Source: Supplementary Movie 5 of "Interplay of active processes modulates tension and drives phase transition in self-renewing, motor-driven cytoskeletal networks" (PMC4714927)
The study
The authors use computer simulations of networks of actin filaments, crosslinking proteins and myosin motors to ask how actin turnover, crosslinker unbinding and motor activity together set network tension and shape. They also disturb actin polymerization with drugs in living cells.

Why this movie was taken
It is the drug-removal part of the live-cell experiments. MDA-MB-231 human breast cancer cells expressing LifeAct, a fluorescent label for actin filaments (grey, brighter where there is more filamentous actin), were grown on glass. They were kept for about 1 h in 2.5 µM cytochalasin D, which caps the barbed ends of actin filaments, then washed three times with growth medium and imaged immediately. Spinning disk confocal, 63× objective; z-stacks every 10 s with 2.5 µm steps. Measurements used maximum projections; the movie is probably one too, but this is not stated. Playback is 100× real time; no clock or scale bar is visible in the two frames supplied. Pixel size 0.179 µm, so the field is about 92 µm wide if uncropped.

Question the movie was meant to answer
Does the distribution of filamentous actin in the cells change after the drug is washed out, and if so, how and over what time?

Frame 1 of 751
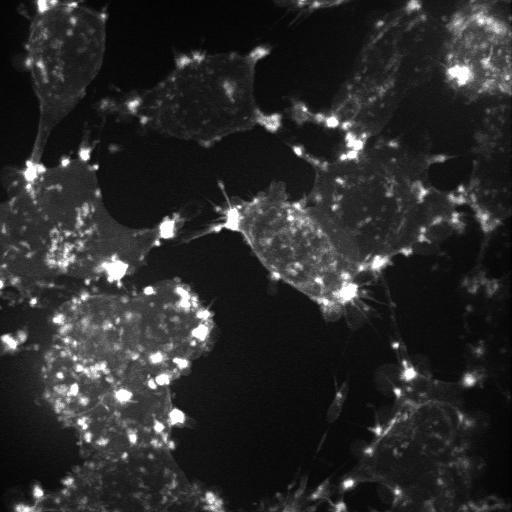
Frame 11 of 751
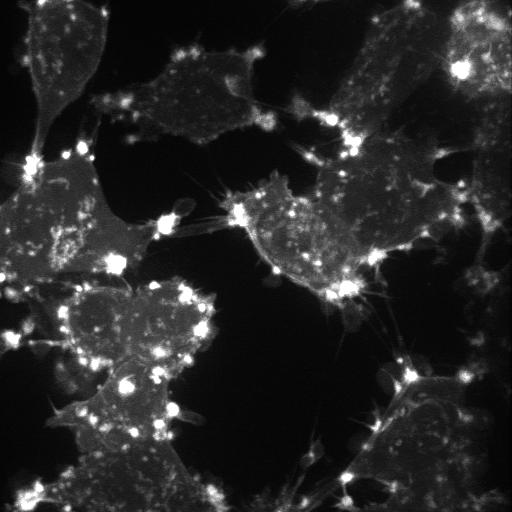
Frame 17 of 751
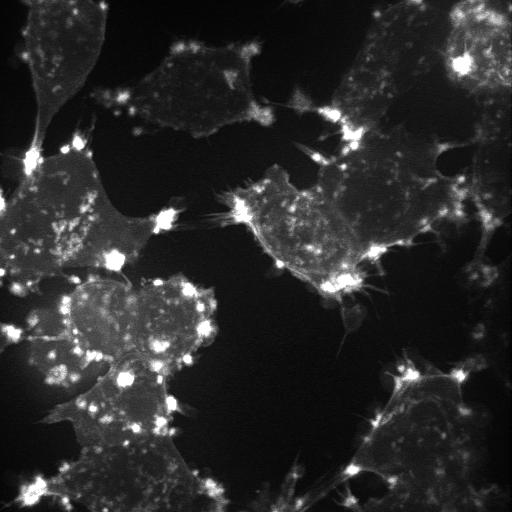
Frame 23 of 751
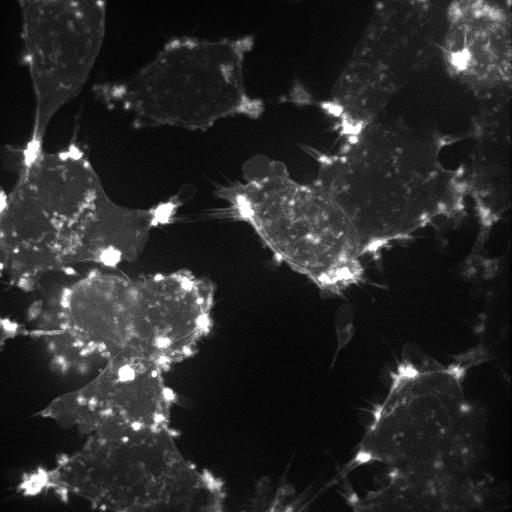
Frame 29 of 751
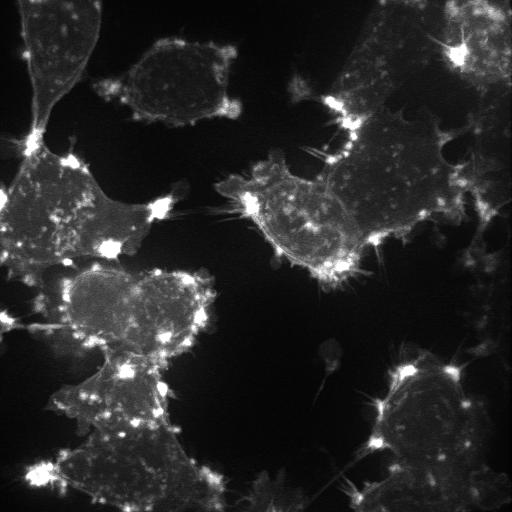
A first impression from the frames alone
A worm-like internal actin cluster breaks up while the large margin foci persist. Seen: at the start a convoluted, bead-and-worm cluster roughly 9 by 13 µm (by eye) lies over the cell body, beside a smooth, puncta-free web. It loosens through frames 22-35. By frames 43-65 it is scattered puncta spread more evenly over the body, while the margin foci are still compact and very bright. The notes do not mention it. Inference: there may be two classes of drug-induced actin. One is fine and quickly redistributed, perhaps microvillus, dorsal-fold or endomembrane-associated actin. The other is dense, contracted and slow. If so, the area of very bright foci misses the earliest recovery. A change of imaged depth could contribute.

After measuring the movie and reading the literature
Fine internal actin loosens before bright edge clumps
In two cells of one movie, fine actin over the cell body broke up or faded within about 3-7 minutes of washing away an actin-blocking drug while bright clumps at the edge stayed longer, but across the field how long a clump stayed visible followed mainly its brightness, and neither its place nor its shape clearly mattered.

Two limits come first. No membrane marker or raw stack is available, so what the internal actin is cannot be tested. And the direct tests for two classes of actin did not find them.

Cytochalasin D caps growing filament ends and the remaining actin gathers into clumps; here they dissolve after washout. The first reader saw a worm-like cluster in the upper-left cell break up while the margin clumps persisted. That is seen. Large connected objects at frames 9-13 shrink to about 110 pixels at frame 25, and by frame 45 the dots fill the body evenly. At about 10 s per frame, supported by matching Fig. 7g by eye, this takes until 4-7 minutes. Pattern correlation over 160 s dips at frames 13-25 and then recovers. The signal is mostly moved rather than lost, the cell is retracting, and its margin foci are clipped.

A second cell gives a cleaner case. In the upper-right cell internal actin falls to under half by frame 17, while a barely saturated rim halves near frame 35. So the order holds in 2 of 2 cells measured with moving masks, in one movie. Less exact tracking agrees in 3 cells and goes the other way in 2, with few objects.

Does this mean two classes? With brightness matched, interior objects last only slightly less than margin ones (201 against 272, p = 0.07). The same lean exists under drug (p = 0.02), so it does not mark recovery. Elongated and round objects do not differ overall (p = 0.58; interior only, p = 0.91), though one brightness bin does favour shorter-lived elongated ones. Brightness dominates. The simplest account is graded recovery, weak aggregates first, but it is an inference, and a detection threshold alone would produce part of it.

The drug-maintained movie is a mixed control. The brightest objects there last the whole window, and one cell holds a fine chain by its nucleus with correlation 0.63-0.81; but another of the three cells measured drops to 0.25, overlapping the washout cell. Retraction or surface movement therefore remains a real rival, as does a membrane-linked pool like the F-actin-positive vesicles of cytochalasin-treated fibroblasts.

The paper does not state the order, but Fig. 7e plots a wide spread of times and Fig. 7g shows internal actin fading before the arrowed focus. What is left is practical: in these 2 cells, measuring only very bright area would miss the earliest change.

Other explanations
1. A separate membrane-associated pool (endosome, Golgi, dorsal fold) that clusters under drug and scatters on washout: about 0.25. For: juxtanuclear place, worm shapes, scattering with little net loss in the upper-left cell, published precedents. Against: no markers; location and shape tests do not separate a class; the upper-right cell fades instead.
2. Cell retraction, rounding or a height change rearranging a surface pattern: about 0.2. For: the mask shrinks by a quarter as the cluster spreads, 2.5 µm z steps, and some drug-maintained cells also lose pattern in 160 s. Against: no sharpness step, two cells alike, projection should retain moved actin.
3. Saturation: inflates persistence in the upper-left cell; not the whole cause, as the upper-right rim is 1-3% saturated.
4. Bleaching or noise: below 0.05; body level does not fall.

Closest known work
Nearest: PMC4847871 (opened, passages): cytochalasin B in chick fibroblasts gives actin patches and also F-actin-positive beta1-integrin vesicles at the ventral surface; recovery at 5, 15 and 30 min in fixed cells. Same: two forms of drug-induced actin, reversible. Left as new: the live order of internal against margin actin, in 2 cells.
PMC3098849 (opened, passages): after latrunculin B washout endosome clusters dissociate by 15 min and spread. Differs: cargo label, no margin foci.
PMC3380866 (opened, passages): cytochalasin D or latrunculin A raises WASH on endosomes; no washout in the passages read.
PMC5070803 (opened, passages): latrunculin A washout, actin grows from nodes as asters and node centres vanish by about 13 min. Different drug and network.
PMC4714927 is the source.

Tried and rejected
The fixed-box clustering measure was confounded by drift. Pattern correlation with a ±7 px search gave 0.12-0.23 for the washout cluster; it was too narrow for the cell's drift of about 12 px, so that contrast with the control is withdrawn and replaced by a check. Fixed interior boxes in the top-left and lower-right cells fell early (2.3 to 1.17; 1.61 to 0.94) but movement spoils them; not counted. A smaller or dimmer object being lost sooner by threshold alone was not removed. Movie 4's largest-object size was too variable (69-247 px) to show persistence. Mask measures after frame 80 are unreliable. Literature searches for microvillar or MDA-MB-231 precedents found nothing closer.

